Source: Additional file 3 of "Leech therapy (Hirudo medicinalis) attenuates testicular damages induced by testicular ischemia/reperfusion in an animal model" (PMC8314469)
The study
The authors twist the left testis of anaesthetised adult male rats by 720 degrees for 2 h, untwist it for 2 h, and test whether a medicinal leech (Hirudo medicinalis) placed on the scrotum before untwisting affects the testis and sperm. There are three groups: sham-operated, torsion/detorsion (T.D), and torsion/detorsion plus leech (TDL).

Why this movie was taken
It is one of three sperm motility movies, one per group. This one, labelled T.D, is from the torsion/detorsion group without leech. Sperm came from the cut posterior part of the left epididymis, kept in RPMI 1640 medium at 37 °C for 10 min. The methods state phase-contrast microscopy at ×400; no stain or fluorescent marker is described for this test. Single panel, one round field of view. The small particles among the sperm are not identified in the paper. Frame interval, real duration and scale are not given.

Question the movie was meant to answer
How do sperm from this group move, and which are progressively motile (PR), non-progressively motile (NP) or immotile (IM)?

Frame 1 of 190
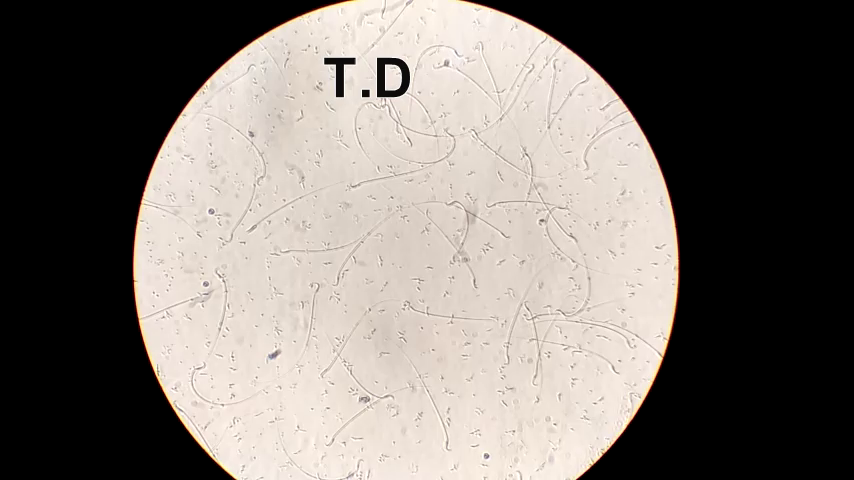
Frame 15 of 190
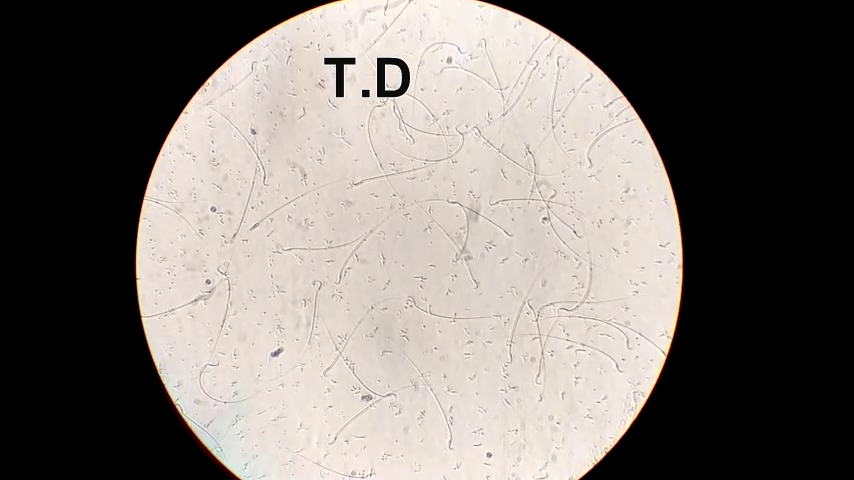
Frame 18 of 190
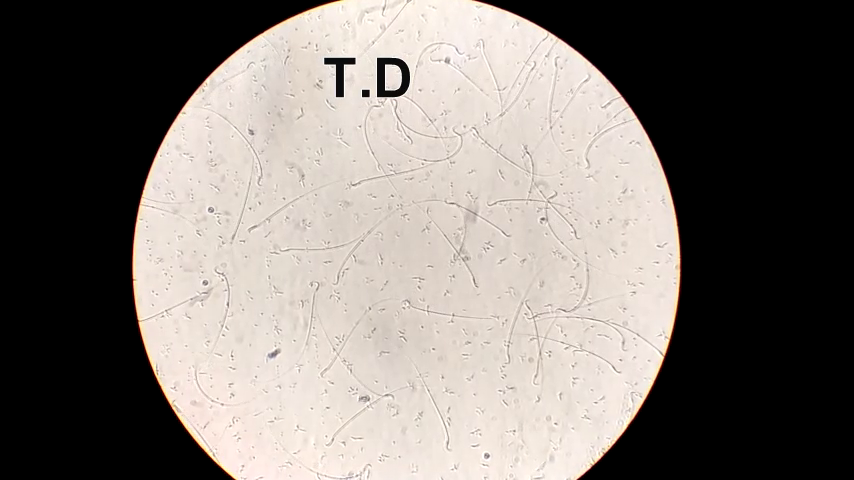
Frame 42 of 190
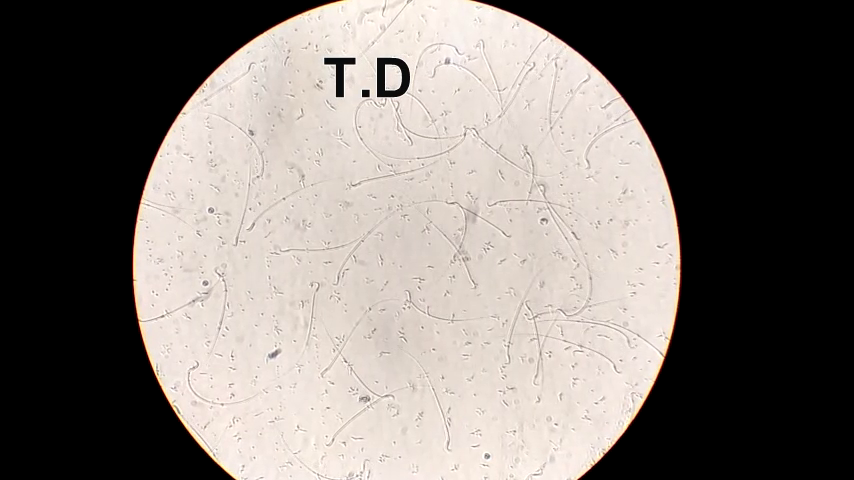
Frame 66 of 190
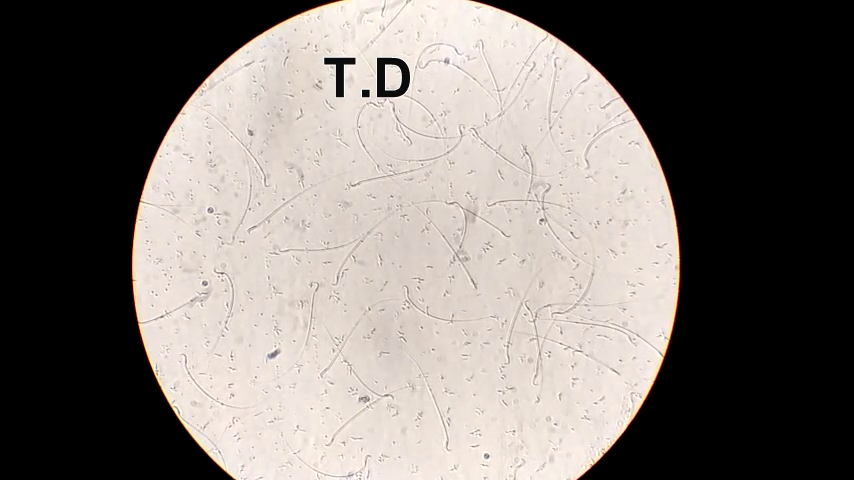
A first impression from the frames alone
Strongly uneven slow-wind, fast-release bending cycle in one stationary sperm. Seen: the front winds inward gradually over about 40-50 frames, then opens within roughly 3-5 frames, near frames 17, 61, 107 and 160. The rest of the cell stays beside the same particles. After at least two releases the deepest curve shifts toward the tail tip. The cell is winding again by frame 185. Established: bends come from dynein sliding, and rat tails have thick, stiff outer dense fibres that store elastic energy. Inference: this resembles a relaxation oscillator, in which dynein on one side builds curvature to a threshold and then a reverse stroke or recoil discharges it. Low ATP, altered calcium or drag could slow the loading phase. The background predicts only PR, NP or IM classes, not this waveform.

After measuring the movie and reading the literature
Stuck rat sperm bend slowly, then snap open
In one field of sperm from rats with a twisted testis, a sperm stuck in place slowly curls its front and then snaps open within a few frames, four times out of four, and one of five other tracked sperm does clearly the same at its own rhythm; the cause is untested.

What cannot be settled comes first: this movie has no stated frame rate and no test of ATP, calcium or force, so the cause of the motion is untested. What follows is motion.

A beating sperm tail normally swings both ways at similar speed. One sperm here, held in place along its tail, does not. Its front curls gradually through about 60-70 degrees and then opens almost at once. Traced in every frame, 3 of 3 complete winds took 29-34 frames and 4 of 4 releases took about 1-4 frames. The first reader's observation is confirmed, including the later appearance of the change further down the tail.

Repeated frames, splicing and rolling do not explain it: no consecutive frames are identical, neighbours beat on through the releases, and the hook keeps its handedness.

It is not confined to one cell. Of five other cells with usable tracks, one (A) clearly does the same, two are weaker, and two are not slow-fast. Cell A repeats every 26 frames against about 48 for the first, so they are not driven together. The cells were picked by eye, so this is no measure of how common it is.

The simplest reading is that one stroke is slowed and the reverse stroke follows at ordinary duration after dynein activity switches sides. I put this at about 55%. Three results count against certainty. The front angle flattens before release, which fits a stall or a snag as well as a threshold. The later change down the tail could be a drag-limited elastic relaxation, not an active bend. And the curled head lies beside another sperm's tail tip, whose trace shifted by 11 pixels at one of four releases. Against a snag, cell A reversed once with clear space round its head; but of three releases viewed, one began near and one began touching another tail. Recoil and snag keep about 20% each.

The sham and leech movies gave no clear example along 26 lines, but those lines favoured still cells in crowded fields. No effect of torsion can be claimed. Lower ATP in rat sperm after torsion is published under different timing, so weakness is only plausible.

In the passages and figures opened, the source paper gives motility classes only. The nearest paper opened describes milder sawtooth bending in tethered human sperm at 20 Hz; elastic storage in tethered mouse sperm and threshold-switching models are also known. What remains new is an extreme, slow form in two rat sperm. Next: high-speed imaging of tethered cells in all groups, with stepped ATP.

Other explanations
1) Passive elastic recoil after the dyneins let go (about 20%). For: fast start, counter-rotation of the tail, delayed spread. Against: a near-straight front followed at once by renewed winding is also ordinary beating; not separable without force data. 2) Mechanical snag on the neighbour's tail tip (about 20%). For: the tip lies beside the wound head, the angle plateaus before release, and at release 2 the neighbour's tail trace at y=335 shifts from x 218 to 207 (other releases about 1-5 px; static particles can capture the trace, as happened at y=342). Against: no consistent jump over the 4 releases; in cell A, of 3 releases viewed, the one at 62-65 has a clear gap around the head, the one at 86-89 is near, and the one at 114-117 starts with contact. 3) Roll or tilt through focus (<3%): handedness unchanged. 4) Pausing or splicing (<2%): other cells beat on through the events. 5) Calcium pacemaker (low, untested).

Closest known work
Nearest: PMC5680276 (passages read): tethered human sperm, sawtooth curvature in time from a second harmonic at about 20 Hz. Same: time-asymmetric beat in a tethered sperm. Differs: human, fast, phase velocity varying only about twofold. PMC8159377 (passages read): tethered mouse sperm at about 7 Hz, anti-hook mean curve in the midpiece, elastic storage and release each cycle; no slow-load, fast-release cycle in those passages. PMC10063217 (passages read): curvature-threshold switching model, compared with human sperm. PMC3854790 (passages read): hook definitions and CRIS-mutant mouse sperm held anti-hook. PMC4354980 (passages read): tethering and rolling. PMC6708217 (passages read): torsion/detorsion lowers rat sperm ATP (3 h torsion, 3 days later). Left as new: the extreme, slow form in rat sperm, in 2 cells. Older rat, mouse and bull work on calcium and switching is remembered, not read.

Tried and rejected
Polar kymographs mixed midpiece and head; replaced by centreline tracing. The 10-90% routine mis-scored release 4. Tracks of B and F2 failed; F clips. The neighbour-tail trace at y=342 locked on a static particle. Synchrony of target and A rejected (periods about 48 and 26 frames). My first draft used the backward delay as evidence against recoil and said the front kept winding until release; the plateau and drag-limited relaxation weaken both, so those odds were lowered. An unbiased search of sham and TDL was not possible in the crowded fields.

